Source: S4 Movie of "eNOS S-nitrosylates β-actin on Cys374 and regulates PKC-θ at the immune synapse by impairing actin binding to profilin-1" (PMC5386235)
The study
The authors ask whether nitric oxide made by the enzyme eNOS affects actin and the signalling kinase PKC-theta at the immune synapse, the contact a T cell makes with an antigen-presenting cell. They use human CH7C17 Jurkat T cells carrying GFP-tagged eNOS or G2A, an inactive, cytoplasmic eNOS mutant.

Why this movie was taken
It shows the G2A control; a companion movie shows an eNOS cell. The cell also expresses PKC-theta fused to a red fluorescent protein, shown here in greyscale (brighter means more PKC-theta signal near the glass). It was placed on glass coated with anti-CD3 antibody, which triggers the T cell receptor and stands in for the presenting cell. Single panel, TIRF microscopy, which lights only a thin layer next to the glass (about 90 nm). The printed clock runs from 0 to 376 s; the caption says one image every 260 ms, which does not fit the clock and frame count (about 0.5 s per frame). Scale bar 10 µm.

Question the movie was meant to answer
How is PKC-theta distributed over the cell's contact with the glass, and does this change with time?

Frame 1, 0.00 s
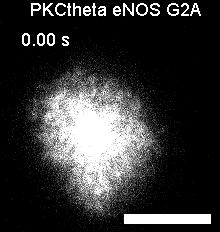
The T cell is pressed against anti-CD3-coated glass, where triggered T cell receptors build an immune synapse. In T cells generally, receptor signalling activates PLC-gamma1, which makes diacylglycerol in the membrane. This lipid helps hold PKC-theta at the synapse, where the kinase promotes NF-kB activation. Actin polymerising at the cell edge flows inward and helps carry receptor clusters and their partners toward the centre. Endothelial-type NO synthase normally needs a lipid anchor, myristate on glycine 2, to sit on Golgi and other membranes. The G2A mutant lacks that anchor and stays cytoplasmic, so this cell shows how PKC-theta behaves without NO from active, membrane-bound eNOS added.

At clock zero the cell has already spread to roughly 16 µm across, so the contact formed before recording began. PKC-theta is concentrated in a central patch about 6 µm wide, surrounded by a weaker, uneven, grainy zone that fades toward the edge, with an extension on one side. This suggests that central accumulation is well under way, although cytosolic kinase close to the glass probably adds to the signal. The centre is saturated, so a ring or clusters inside it could be hidden, and the faintest rim is cut off by the display. Later frames will test whether the central pool persists, tightens or disperses.

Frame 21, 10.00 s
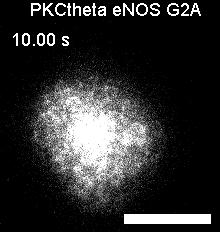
The T cell keeps its central PKC-theta pool over these 10 s, while the kinase signal fades unevenly around it. Total signal falls by about 15%, and the saturated core goes from about 6 to 4.5 µm. This does not establish compaction: bleaching shrinks a saturated area in the same way, as would a small loss of kinase from the membrane.

Local differences are more informative. The PKC-theta concentration in the extension is distinct for about 2–3 s, then loses nearly half its signal by 10 s. A patch on one flank, about 5 µm from the centre, stands out by 4 s because it holds its signal while its surroundings dim by about a sixth. Uniform bleaching would not spare one site and nearly halve another. PKC-theta probably exchanges between cytosol and membrane as local diacylglycerol varies, or the ruffling membrane shifts within the thin TIRF layer. The patch stays where it appeared, so it is not being carried inward.

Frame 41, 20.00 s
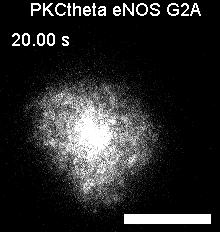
The T cell holds PKC-theta at the centre of its contact, while distinct peripheral patches prove short-lived. The saturated core shrinks from about 4.5 to 3.5 µm and stays in place, and the surrounding zone dims too, with no matching gain elsewhere. Bleaching, or a modest net loss of kinase from the membrane, explains this at least as well as inward compaction.

The flank patch keeps its signal until about 14 s, then is lost within a few seconds, mostly between 16 and 18 s. It fades roughly where it formed. In Jurkat cells spreading on anti-CD3 alone, actin near the edge flows inward at 85–95 nm/s (PMC5778112), so a patch carried at that speed for the 12 s it lasted would have moved about 1 µm. Local unbinding as diacylglycerol falls, or membrane lifting from the glass, is therefore more likely for this patch. Fainter grain in the outer zone may behave differently. Small foci in the extension and on the lower flank at 20 s are too brief to call new recruitment.

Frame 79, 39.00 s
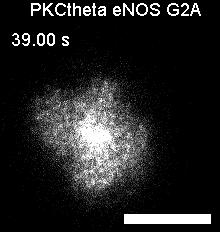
The T cell keeps PKC-theta at the centre of the synapse while its outer kinase zone breaks into lobes. The saturated core stays in place and shrinks from about 3.5 to 2.5 µm as the whole contact loses about a fifth of its signal, which continued bleaching could explain.

The periphery changes unevenly. From about 30 s, and clearly by 36–39 s, the edge draws in by roughly 1 µm at two places: a cleft between a broad and a narrow lobe on the side away from the extension, and the flank beyond the narrow lobe. Over the same seconds the narrow lobe pushes out by about half a micrometre, and the extension keeps nearly all its signal. Uniform bleaching would neither carve out sectors nor move an edge outward. The cell is probably protruding and retracting locally as actin assembly varies around the rim, although local gain and loss of membrane-bound kinase would look similar without a membrane or actin marker.

The extension regains brighter foci near its margin at 36 s, which weaken by 39 s, so it seems to be a recurring site of kinase binding or close contact. None of these foci can be followed to the centre.

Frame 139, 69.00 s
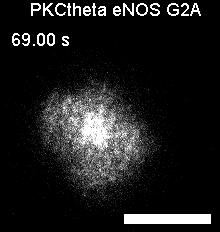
The T cell keeps its central PKC-theta pool while the outer zone is remodelled from separate lobes into a rounder contact. The pool itself shifts: between about 45 and 60 s the bright core moves roughly half a micrometre away from the extension. It also becomes a little shorter and rounder, from about 4 by 3 to 3.3 by 2.7 µm, because its tail toward the extension dims. The saturated area briefly recovers near 64 s as the surrounding zone brightens slightly too, which bleaching cannot do. From about 59 s the core stands out more sharply from the zone beside the extension, which fits kinase being retained better at the centre than outside, or the whole contact settling a little differently on the glass.

At the rim, the extension loses its bright marginal foci after about 49 s. Both lobes draw in by roughly 1 µm, the broad one mostly between 45 and 49 s, and the cleft between them regains some signal by 69 s. Signal therefore returned to a sector that had lost it, so that loss was reversible. Actin-driven protrusion and retraction probably cause this, but changing diacylglycerol remains possible. No single focus can be followed into the core.

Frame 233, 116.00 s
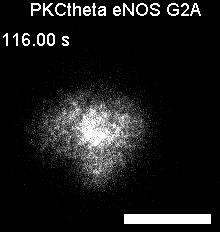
The T cell holds its PKC-theta pool at the synapse centre while reshaping the contact around it. The core dims and becomes more diffuse around 84 s, then recovers, broadening sideways by 108 s, and at 116 s is still about 3–4 µm across. The change is modest: average signal in the inner contact shifts by only about 5–8%, which moves the saturated area by a third. The inner zone gains while the rim keeps fading, so kinase is either rebinding near the centre or being drawn toward it, although a slight change in membrane height or focus could contribute.

The extension narrows from roughly 7 to 5 µm, mostly by 84 s, as its flanks lose signal, leaving a three-lobed contact. The side lobes also swing round: the broad one spreads outward and toward the extension by about 108 s, and the opposite one moves away from it. Their movement around a fixed core suggests local actin-driven protrusion and retraction, with central kinase held largely independently of the rim. Neither actin nor diacylglycerol is visible, and no peripheral focus can be traced all the way into the centre.

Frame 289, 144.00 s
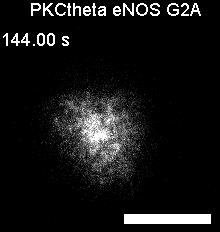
The T cell loses PKC-theta signal from its whole contact as that contact becomes more compact. From about 120 s the core, the zone around it and the rim all decline gradually, and total signal falls by about a third by 144 s, several times faster than during the preceding minute. The core's brightest part is then only about 2 µm wide, inside a weaker central zone. A loss shared by all zones and faster than the earlier fading suggests that kinase leaves the membrane generally, or that the membrane rises slightly from the glass or focus, with bleaching underneath. The core need not have moved.

The broad lobe starts to draw in at about 126 s and retracts steadily by roughly 2 µm by 144 s, about 0.1 µm/s, after its inner part briefly brightens at 126–130 s. The flank of the extension facing the opposite lobe pushes out by about half a micrometre by 128 s, so the three-lobed outline becomes rounder. Opposite changes on two sides fit local actin-driven retraction and protrusion. The core does not grow as the lobe retracts, so any kinase drawn inward is too little to offset the general loss. A short arc of kinase below the core at 144 s is too new to interpret.

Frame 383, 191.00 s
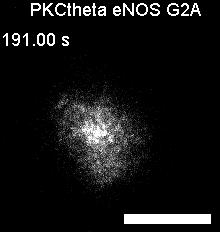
The T cell first loses more PKC-theta signal, until about 153 s, and then regains some of it across the whole contact. By 168 s total signal is up by about a fifth, with core, surrounding zone and rim rising together. The extension gains most, by nearly half, and has a focus near its tip at 183 s. Bleaching cannot explain a regain. Because it is shared, it points to a cell-wide change, such as the membrane settling closer to the glass or focus, or more kinase binding everywhere, with extra recruitment or tighter contact in the extension.

From 168 to 191 s the balance shifts to the centre: the core brightens slightly, to a grainy patch about 3 µm across, while the surrounding zone dims by almost a fifth. This is better evidence for selective central retention than the earlier regain.

The notch between the broad lobe and the extension deepens until about 176 s and partly refills by 191 s, while the shoulder opposite draws in by almost 1 µm from about 170 s. This fits local actin-driven retraction and re-spreading. The arc below the core is gone by 152 s. During the first 200 s, fine kinase texture 4–6 µm from the centre drifts inward at about 0.08 µm/s, close to actin flow. The trend is weak, and no focus can be followed into the core.

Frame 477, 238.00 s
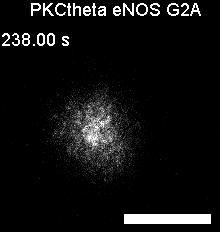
The T cell still keeps PKC-theta at the synapse centre, but the pool becomes weaker and less cohesive as the contact grows rounder. The core keeps its brightness until about 216 s, stretching slightly by 214 s, and narrows to a smaller spot at 222 s. Between about 216 and 238 s core, surrounding zone and rim all lose signal together, by nearly a third overall, so this is a drop across the whole contact rather than loss from the centre alone. A rise of the membrane from the glass or focus, or general kinase release, could cause it, with bleaching adding to it.

The core's shape changes separately. From about 234 s it has a notch on one side, leaving a curved patch whose brightest part is about 2.5 by 1.2 µm. The notch lasts several seconds, longer than the frame-to-frame grain, so kinase is probably lost or lifted locally there. With less saturation, structure hidden earlier could also be showing.

The notch beside the broad lobe has refilled by 214 s and the extension shortens by more than 1 µm. Actin-driven retraction fits this, but overall dimming also hides a faint rim. The inward drift of outer texture is no longer detectable after about 200 s, when the rim signal is low.

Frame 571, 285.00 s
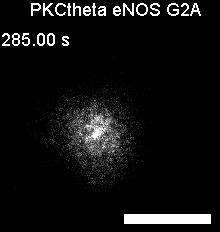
The T cell rebuilds a compact central PKC-theta pool, so the break-up at 238 s was a reversible dip rather than lasting loss. The core is weakest and still notched near 246 s, regains a central bias by 254 s, and condenses by 262–270 s into an elongated patch. Until 270 s its peak rises by almost a third while the surrounding zone does not brighten, so kinase is concentrating at the centre, by rebinding there where diacylglycerol is probably supplied or by short-range gathering of bound kinase.

From about 270 to 280 s the change is different: core, surrounding zone and rim all brighten, the faint rim relatively most, and the core is brightest and tightest at 277 s, about 1.5 µm across. This shared rise fits the membrane settling closer to the glass or focus, or more binding across the contact. By 285 s all zones are falling again.

Bleaching cannot produce either regain. Re-forming within about half a micrometre of the old site suggests that something there persists, perhaps a receptor-rich signalling zone or simply the place where the cell body presses closest. The extension reaches out slightly again from 262 s, and no rim focus can be followed inward.

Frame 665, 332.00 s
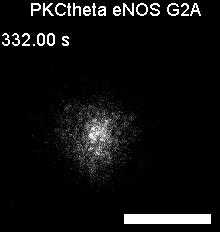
The T cell loses and then partly regains PKC-theta signal across its contact, with the central site preserved throughout. From 285 s all zones dim, and the contact is weakest at about 306–308 s, when total signal is down by roughly 30%. By about 316 s core, surrounding zone and rim have all partly recovered, and the core then holds nearly the same brightness until 332 s, as a grainy patch 2–3 µm across. Changes in its outline at 320–324 s, when it leans toward one flank, are not accompanied by any loss of signal.

A fall and recovery shared by all zones again points to a cell-wide cause: the membrane or focus shifting slightly within the thin TIRF layer, or binding changing across the whole contact. It is weaker evidence for a cycle of release and rebinding confined to the centre. The lower peak than at 277 s could reflect bleaching or fewer bound molecules.

A focus about 2.5 µm from the core is distinct for only about 2 s near 316 s and does not travel inward. Small foci just below the core at 332 s are too new to interpret.

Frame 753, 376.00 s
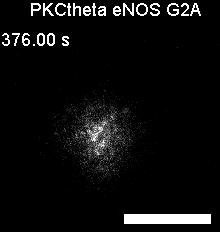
The T cell ends the recording with PKC-theta still enriched at the synapse centre, in a weaker and less cohesive pool. The core tightens at 336–340 s as the zone around it dims slightly, which fits kinase being retained at the centre. It broadens by 346 s and is a smoother, elongated patch at 362 s. From about 368 s it loosens, and over the last few seconds a second, fainter patch shows below the main one, so the pool spans about 4 µm. The fine strands at 376 s differ from one frame to the next and are probably noise at this low signal, but the two-part shape lasts several seconds and may reflect clusters or an uneven membrane.

The upper lobes fade and the contact looks rounder, which fits partial retraction, although bleaching would also hide a faint rim.

Over 376 s, this G2A cell therefore keeps a central bias despite net dimming. Its outer kinase texture showed a weak inward drift in the first 200 s, but delivery of kinase from rim to centre was not followed. Whether active eNOS changes that requires the companion cell and more replicates.

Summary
T cell receptors triggered by anti-CD3 build a synapse. In T cells generally, PLC-gamma1 then makes diacylglycerol, which helps hold PKC-theta at the membrane. This cell carries inactive, cytoplasmic eNOS. It has already spread at 0 s, with PKC-theta in a saturated central patch about 6 µm wide inside a contact about 16 µm across. By 39 s the saturated core is about 2.5 µm wide and the outer zone has become lobed. Lobes and notches then come and go, which fits local actin-driven protrusion and retraction, although actin is not visible. Between 45 and 60 s the core shifts about half a micrometre away from the extension, and afterwards stays near one site.

After 120 s, signal falls and partly recovers repeatedly: it is low near 153, 246 and 307 s and higher near 168, 277 and 316 s. Core, surrounding zone and rim mostly rise and fall together, so a cell-wide cause is likely: membrane height or focus, or binding across the whole contact. A few changes are central only: the core gains while its surroundings dim or hold at 168–191, 246–270 and 332–340 s. At 376 s a weak, loose central patch remains in a dim footprint about 10 µm across. Net dimming probably combines bleaching with some kinase loss or retraction.

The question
PKC-theta is concentrated at the centre of the contact and declines, unevenly, toward the rim. This central bias lasts throughout, but the pool dims, shrinks and changes shape, becoming notched at 234–250 s, compact at 277 s and loose again at 376 s. Distinct peripheral foci appear and fade in place. Fine texture 4–6 µm from the centre drifts weakly inward at about 0.08 µm/s during the first 200 s, but it cannot be followed into the core.

The movie answers the question partly. The frames at 0, 39, 144, 238 and 376 s show the distribution clearly. Saturation hides early central structure, the display cuts off faint rim signal, so the contact appears to shrink as it dims, and bleaching, cytosolic kinase and membrane height confound the changes. Initial recruitment was missed. One G2A cell cannot show what active eNOS does.

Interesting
1. Signal over the whole contact dips and recovers several times, while the centre keeps its place. Cell-wide pulses of diacylglycerol or rocking of the membrane within the TIRF layer could do this, as could focus drift. The shared fluctuation is fairly certain, its cause is not. Image PKC-theta with a diacylglycerol sensor, a membrane marker and focus lock, and measure exchange by photobleaching recovery.

2. The outer kinase texture drifts inward at about the speed of actin: 85–95 nm/s at the edge of Jurkat cells on anti-CD3 (PMC5778112), and about 0.07 µm/s in this study's movie of a G2A cell's actin. Yet the core does not grow when a lobe retracts by about 2 µm at 126–144 s. Some kinase may ride the flow and unbind before the centre. Confidence is low to moderate, because the drift is weak. Track actin, receptors and single kinase molecules, then acutely block actin flow.

3. PKC-theta centres although anti-CD3 is the only stimulus described. One review makes synaptic localisation depend on CD28 (PMC3425079), but on bilayers without a CD28 ligand the kinase still gathered inside the actin ring, and only its central microclusters needed that ligand (PMC3994095). Receptor signalling may therefore suffice for the broad central bias here, or the cell body may press closest there. In the companion eNOS cell the signal is instead weakest at the centre from about 175 s, but that cell was imaged while still spreading. Confidence is low. Compare with a cytosolic fluorescent protein, a PKC-theta mutant unable to bind diacylglycerol, and glass with added CD28 ligand.

